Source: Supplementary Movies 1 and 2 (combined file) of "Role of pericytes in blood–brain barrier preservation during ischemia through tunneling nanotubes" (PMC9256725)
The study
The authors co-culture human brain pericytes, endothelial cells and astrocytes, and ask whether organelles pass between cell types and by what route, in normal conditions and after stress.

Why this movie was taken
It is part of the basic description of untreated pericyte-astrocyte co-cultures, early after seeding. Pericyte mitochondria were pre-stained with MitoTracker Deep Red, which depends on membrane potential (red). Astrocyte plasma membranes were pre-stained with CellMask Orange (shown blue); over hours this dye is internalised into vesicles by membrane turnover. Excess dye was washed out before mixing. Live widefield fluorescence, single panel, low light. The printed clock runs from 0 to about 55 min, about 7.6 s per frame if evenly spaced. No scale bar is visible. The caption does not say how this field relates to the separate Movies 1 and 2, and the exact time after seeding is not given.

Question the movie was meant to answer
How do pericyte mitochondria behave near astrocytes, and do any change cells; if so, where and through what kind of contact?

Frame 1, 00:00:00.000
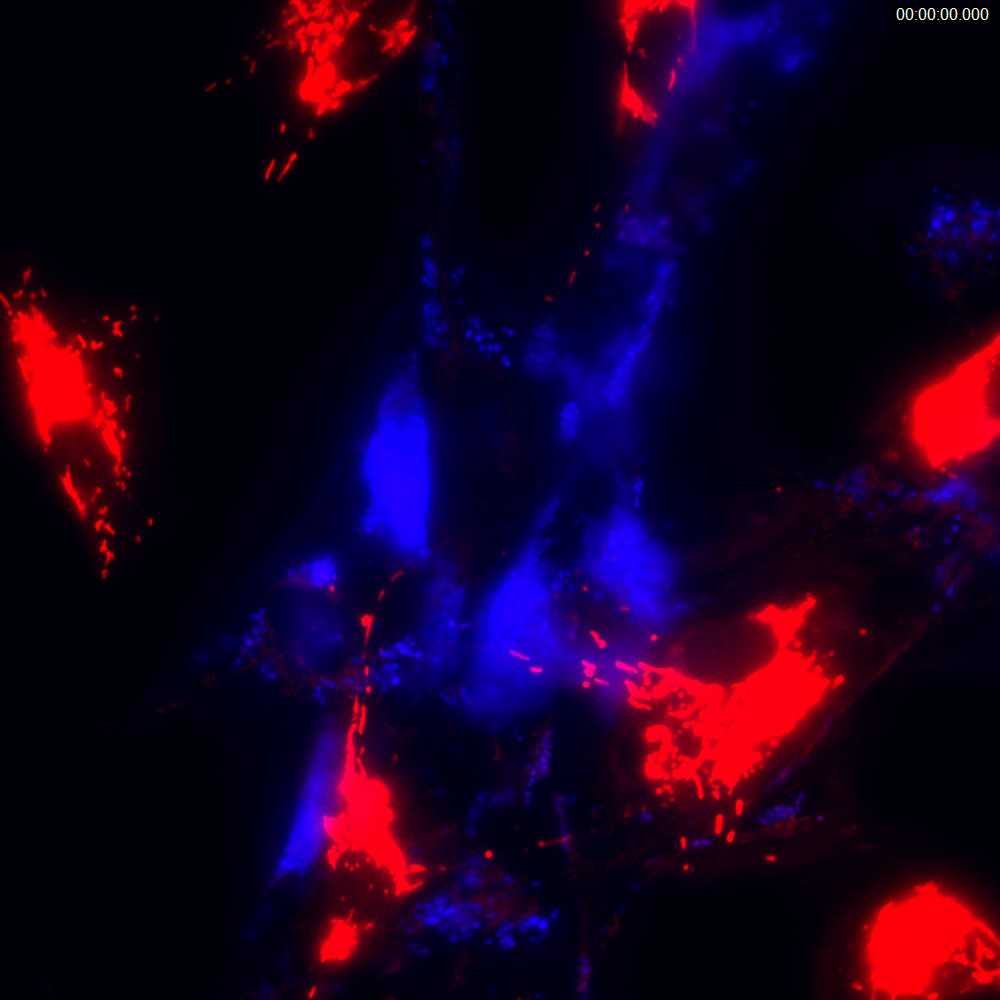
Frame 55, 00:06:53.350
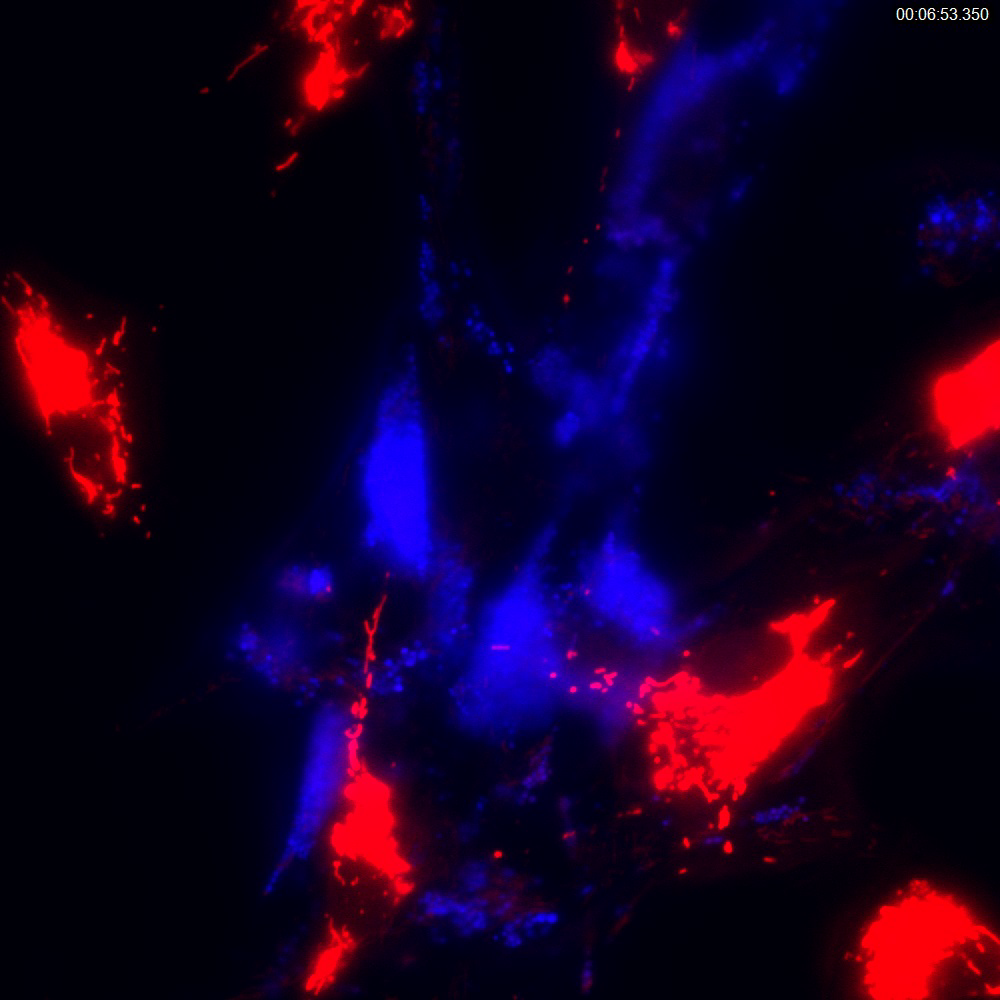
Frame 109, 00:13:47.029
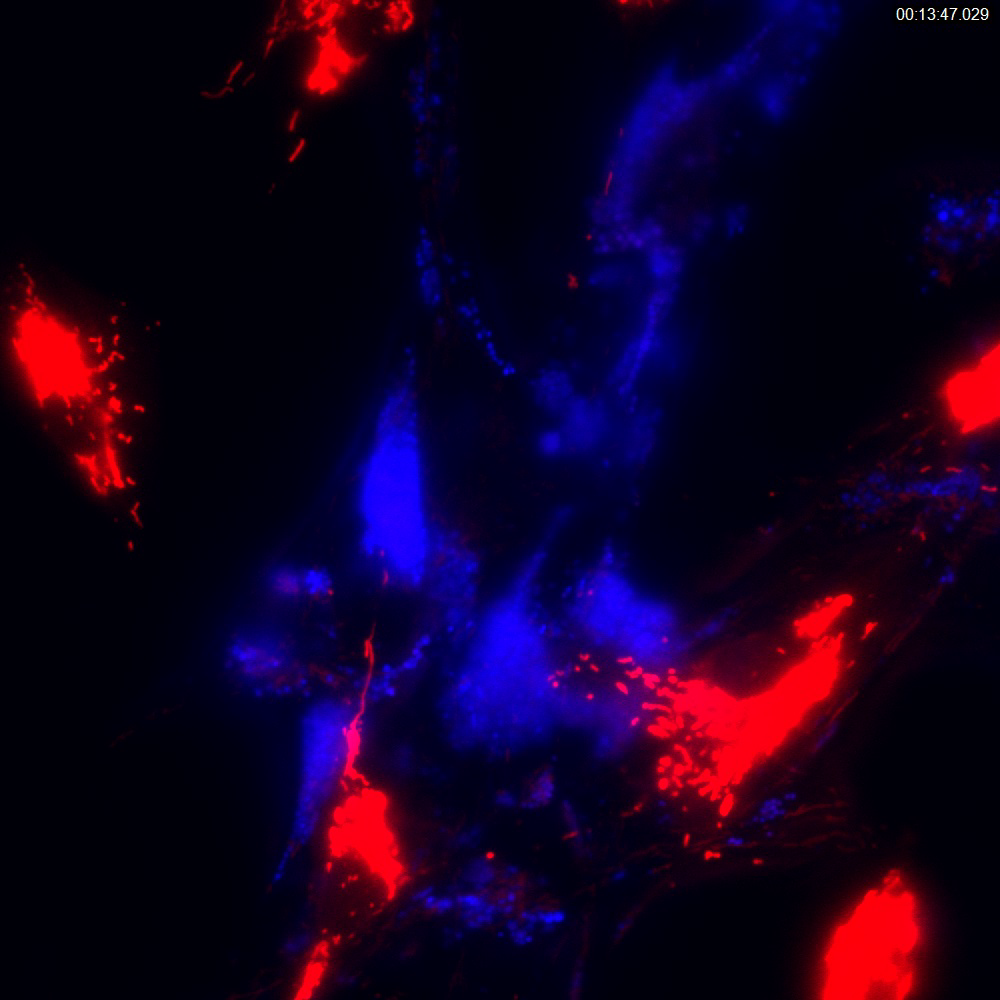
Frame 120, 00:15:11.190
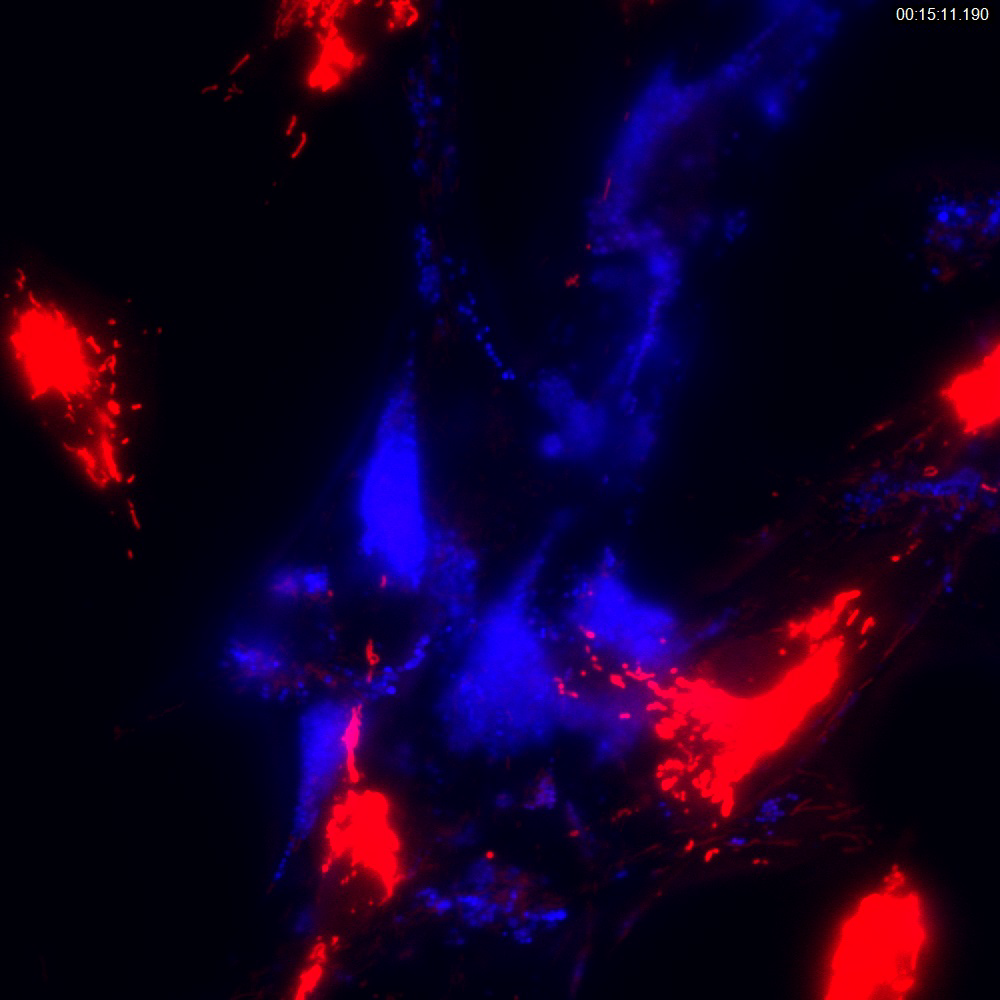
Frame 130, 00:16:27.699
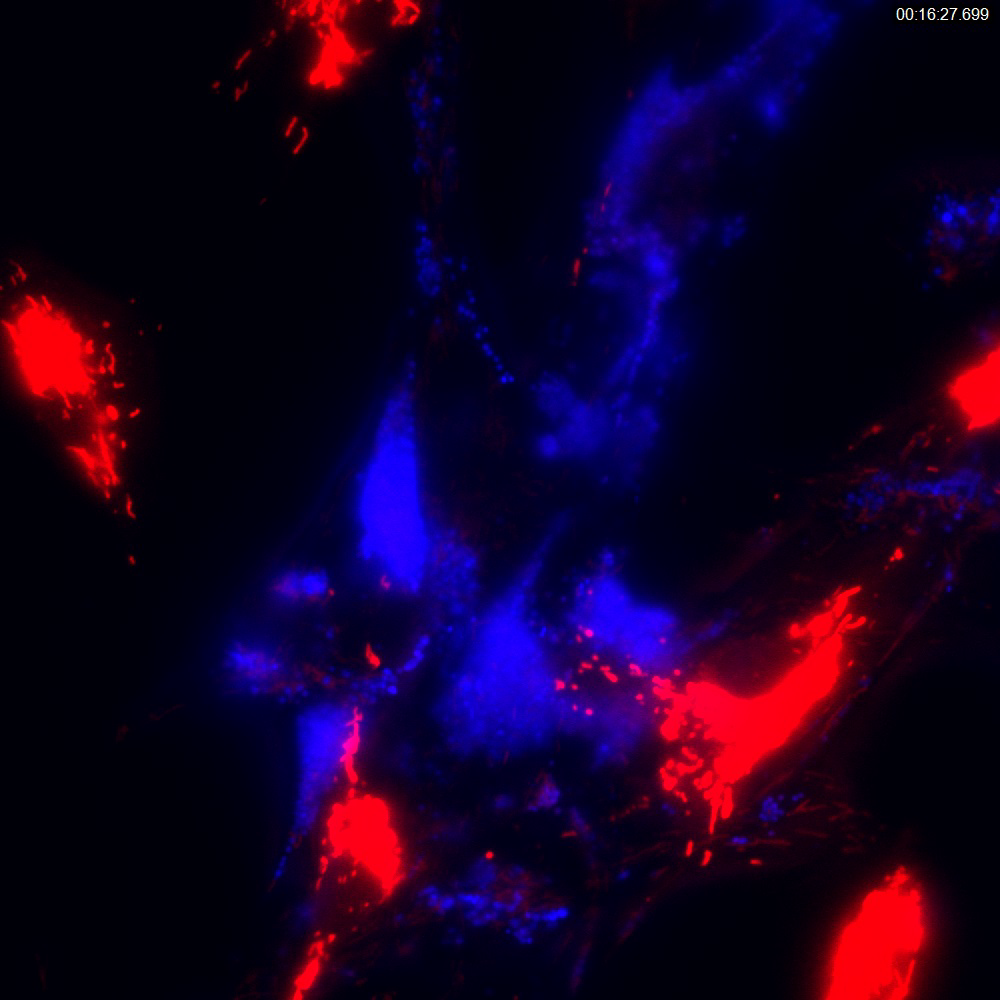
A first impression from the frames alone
Cells with only punctate CellMask are also the ones with a dim MitoTracker network, from the first frame. Seen: several cells have no smooth CellMask body, only scattered vesicles, and these show faint thread-like MitoTracker signal interleaved with the vesicles from the start. Astrocytes with strong smooth CellMask show little such network, although bright signal could hide it. The threads fill much of the cell, unlike the few bright rods exported by pericytes. Inference: three origins are possible. They may be astrocytes with fully internalised CellMask that took up leaked MitoTracker. They may be poorly loaded pericytes that took up astrocyte membrane, which would be transfer in the reverse direction. Or they may be astrocytes that received mitochondria before imaging. Assigning cell type by dye alone is unsafe in this field.

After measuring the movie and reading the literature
Dim donor dye in neighbouring cells' mitochondria
A faint mitochondrial network, clear in three of three flat dotted cells measured at the start, later also appears in two of three measurable rounded blue cells, so it does not mark a separate class of cell and is more likely spread dye than many donated mitochondria, though the cause is untested.

No test available here can prove where the red dye came from: there is no genetic label, marker stain, single-dye control or unexposed astrocyte in this field. What follows separates what is seen from that untested cause.

Seen. Pericytes should be the only cells with red mitochondria. With the red channel brightened, a dim network appears in cells whose blue membrane dye is confined to vesicles. At frame 1 it is present in 3 of 3 such cells measured (4.9-7.0% of pixels) and weak in 3 of 4 smooth blue bodies (1.0-1.5%); the fourth is contaminated by pericyte rods. So the first reader was right about the start. The vertical strand is a weak example.

The split does not last. By the end, 2 of 3 scorable smooth bodies reach 5.3-5.5%, like the flat cells. One stays at 2.3%, and its faint red follows its blue, so it may have no network at all. In the vincristine movie both CellMask bodies scored, one smooth and one vesicular, carry a network from the first frames. A pasted network would have been detected in a smooth body at frame 1 if sharp, but largely missed if out of focus. The authors report that membrane dye becomes vesicular over hours. One astrocyte population at different stages, with thick cells out of focus, fits most of this.

The threads are probably not blue bleed-through: late threads carry little blue, vesicles add at most 4% red, and a bright blue rim in the vincristine movie has almost no red. Early in the main movie the separation is less clean.

Inferred. The authors count roughly one to four pericyte mitochondria per untreated astrocyte at 24 h. Cell-filling networks do not fit that, but resemble their own image of leaked dye after a short wash. They report none after a 24 h wash, which counts against leak; Methods say overnight. Persistence under vincristine favours dye, although contact transfer could survive it. Work with genetic labels shows MitoTracker Deep Red moving from astrocytes into neurons' mitochondria without organelles, and MitoTracker Red moving despite cytochalasin D.

I favour dye transfer at about 60%. Earlier organelle transfer, or a weakly stained pericyte with astrocyte dye, remain open for single cells. Movies 1 and 2 are crops of this field. The bright rods are a separate matter and are not refuted. The lesson, that faint red alone is not proof of donated mitochondria, is already in print; this is a probable new example.

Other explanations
1. Mitochondria received before imaging: about 15%. For: co-culture began earlier; bright rods do lie over astrocytes; contact transfer could survive vincristine. Against: the authors count only about 1-4 per untreated astrocyte; the networks are dim and fill cells.
2. At least one named cell is a weakly stained pericyte carrying astrocyte dye (reverse direction): about 15%, chiefly the right-hand or lower-right cells next to pericytes. For: the vincristine pericyte has CellMask signal inside its outline, though overlap in depth is possible. Against: CellMask bodies also have the network. No cell was identity-tested.
3. CellMask bleed-through: about 5% for the threads in punctate cells. Against: a check, and in Movie 16 a bright CellMask rim (blue 149) has red 1.2 and 0.2% network. It could explain the upper smooth body here, where red follows blue.
4. Pericyte haze or autofluorescence: about 5%. Thread shape argues against haze; there is no unstained control.

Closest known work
Nearest: PMC13030966 (opened, passages), Cell Rep Methods 2026: astrocytes labelled with GFP and MitoTracker pass MitoTracker, Deep Red included, to neurons' own mitochondria without mitochondrial transfer, also by conditioned medium. Same kind of mechanism and one same dye; differs in cells, and it has the genetic label missing here.
PMC10917768 (opened, passages), Commun Biol 2024: MitoTracker Red passes between cells independently of mitochondria, contact-dependent, resistant to cytochalasin D. Different cells and dye.
PMC9256725 (source, opened): same cells and dyes; shows leak after a 1 h wash and claims its absence after 24 h.
PMC5699187 (search listing only): CellMask-type dyes confound vesicle uptake studies.
Left as new: only a probable further example, in pericyte-astrocyte co-culture and in the paper's own movies. No new mechanism.

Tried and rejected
Lasting smooth-versus-punctate difference: not held in 2 of 3 scorable smooth bodies, held in 1, and absent in Movie 16. Bleed-through for threads: disfavoured, not excluded in the upper smooth body. Brightness alone hiding a sharp network at frame 1: rejected by injection; defocus not rejected. Gradual dye uptake: no steady rise in the strand, no claim made. Movies 1 and 2 as repeats: rejected. Movie 12 as a cytochalasin D test: inconclusive.

